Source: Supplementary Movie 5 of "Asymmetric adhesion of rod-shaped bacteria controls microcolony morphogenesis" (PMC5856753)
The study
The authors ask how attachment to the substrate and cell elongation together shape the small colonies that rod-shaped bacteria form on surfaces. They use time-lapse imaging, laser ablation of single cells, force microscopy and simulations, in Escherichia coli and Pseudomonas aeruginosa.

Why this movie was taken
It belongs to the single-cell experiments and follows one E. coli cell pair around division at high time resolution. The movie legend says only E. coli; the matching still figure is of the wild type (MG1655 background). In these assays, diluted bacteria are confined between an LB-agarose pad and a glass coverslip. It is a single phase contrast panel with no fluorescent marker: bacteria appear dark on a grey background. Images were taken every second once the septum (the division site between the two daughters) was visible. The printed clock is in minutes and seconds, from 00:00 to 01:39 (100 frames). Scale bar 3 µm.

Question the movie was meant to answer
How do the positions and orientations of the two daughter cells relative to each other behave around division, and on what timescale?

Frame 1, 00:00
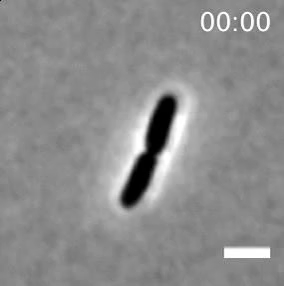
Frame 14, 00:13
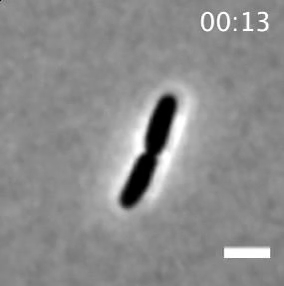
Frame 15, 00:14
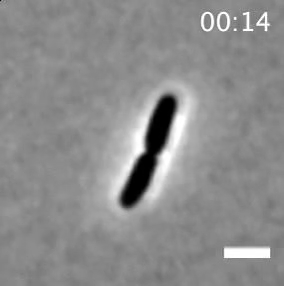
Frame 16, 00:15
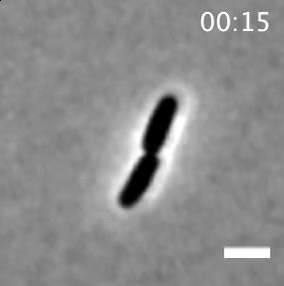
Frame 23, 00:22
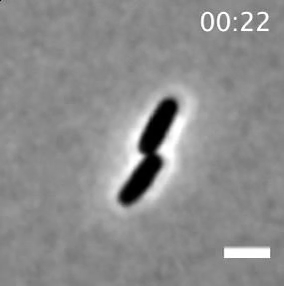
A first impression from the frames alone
Daughters start to reorient in one unresolved step of a second or less, after 14 seconds of near-stillness. Seen: the chain barely changes until 00:14, then the new poles slip about 0.33 µm past each other by 00:15 and both cells turn about 4°. Pace falls well below this in the next seconds. Established: growth supplies only a few nanometres per second here, and millisecond mechanical daughter separation is known in some Gram-positive bacteria. Inference: the last load-bearing septal wall fails like a fracture and releases stored stress, rather than being dismantled smoothly by amidases. One second is only an upper limit, so the true event could be far faster.

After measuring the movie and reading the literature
Dividing bacterial sisters slip apart with a jerk
In the one E. coli pair filmed every second, two sister cells that had been almost still swung about four degrees within one second and then kept sliding for several more; the authors already call this rapid repositioning buckling, and whether the last piece of wall between the cells cracked cannot be seen.

What cannot be tested comes first: the septum is unlabelled, only one pair was filmed every second, and no mutant was filmed at that rate. The cause of the step is therefore inference.

The step itself is real in that 1 of 1 pair. Two E. coli daughters hold nearly still for fourteen seconds; between 00:14 and 00:15 their new poles slip 0.34-0.36 µm past each other and both cells turn about 4° in the same sense, at three segmentation thresholds. Background, drift and total cell area give no sign of a splice, a missed interval or a knocked pad.

The movement is not one clean break. Sideways creep speeds up several-fold over the last five seconds before the step. The step makes only a quarter of the later slip. Motion slows, then speeds up again at frames 20-26, when the old poles approach by about 0.6 µm in seven seconds. A smaller jump comes at frames 53-55, long after the poles have passed each other, so second-scale slips do not need an intact septum.

Growth adds about 3.6 nm/s to total cell length, so a stored or outside force must act. I favour, as inference, the authors' account: a pair compressed between adhering old poles buckles once the septum stops resisting shear. I first took straightening of both bodies in the step frame as support. That was wrong: the scan clipped the cell edges, and a wider one gives a change whose sign depends on the window for the upper cell, and is nil or modest for the lower. It is withdrawn and the probability lowered. Also against simple pinning, the old poles move outward during the step, and Δ4adh cells in Movie 2 slide side by side too, at unknown speed.

Fracture of the last septal wall is neither shown nor excluded. Smooth thinning that crosses a buckling threshold, or stick-slip after the wall is cut, would look the same at one frame per second.

The paper already reports rapid repositioning by buckling, shows a 0 s / 1.5 s pair in Fig 2d and abrupt drops in several Supp Fig 4d traces. In what I read it does not describe the precursor or the two stages. In Movie 3, 2 of 3 pairs shorten abruptly within one two-minute frame and one does not, too coarse to test the step.

Fast mechanical separation is published for some Gram-positive bacteria and reported as not seen among the Proteobacteria considered. An E. coli fracture would matter, but needs faster imaging with septal labels in many pairs. What is new here is a finer description of one reported event.

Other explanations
(a) Brittle fracture of the last septal wall sets the pace (first reader): about 15%. For: the step fits in one frame. Against or unresolved: 5 s of rising creep first; only a quarter of the slip is in the step; buckling would be fast whatever the speed of enzymatic cutting; septum not visible.
(b) Stick-slip of adhesion or cell-cell/gel friction after the wall is already cut: about 18%. For: a 1-2 s jump recurs at frames 53-55, when the poles are long past each other. Against: the first step is about 6-8 times larger in offset.
(c) Gel or capillary squeezing draws the cells side by side: not separable from the second stage with these data; may act together with buckling or (b).
(d) Frame gap, splice, pad jolt or segmentation jump: under 2%.
Enzymatic thinning and mechanical failure are not exclusive; a 1 s interval cannot separate them.

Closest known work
Nearest: PMC5856753 (source; opened by passages): same movie, rapid repositioning reported as buckling. Left as new: only a finer description of one pair (onset step, precursor creep, second stage, late jump).
PMC4999543 (opened by passages): millisecond to tens-of-milliseconds mechanical separation in Staphylococcus/Macrococcus and Actinobacteria; not observed among Proteobacteria; describes E. coli separation as gradual over minutes, citing others; its own Gram-negative tests were Neisseria and Moraxella. Same: abrupt motion at separation. Differs: hinged opening there, parallel turning and shear here.
PMC2818839 (opened by passages): E. coli daughters slide side by side on agar after first fission (79 of 83), substrate- and Lpp-dependent; no second-scale kinetics in the passages read.
PMC4458516 (opened, only references returned): no bearing shown. PMC5533458, PMC12440217 (listing only): amidase control of septal splitting.

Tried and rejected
Straightening of the cell bodies as proof of stored bending: withdrawn. First measured in a check with a scan that clipped the cell edges; the recheck in a check was still clipped (poorly conditioned fits); the wide scan depends on window and is not unique to the step. Splice, missing time, jolt, duplicates: rejected. Blur or double image in frame 16: no convincing sign. Exponential relaxation from frames 15-19 as the whole story: rejected, since the pace rises again. Movie 3 boxes in checks clipped two pairs; replaced by a check. Neck darkness: saturated near black, no guide to septum opening. Threshold 95 shows one later offset jump of 0.746 µm/s outside frames 16-27 and absent at the other thresholds, taken as a segmentation glitch.

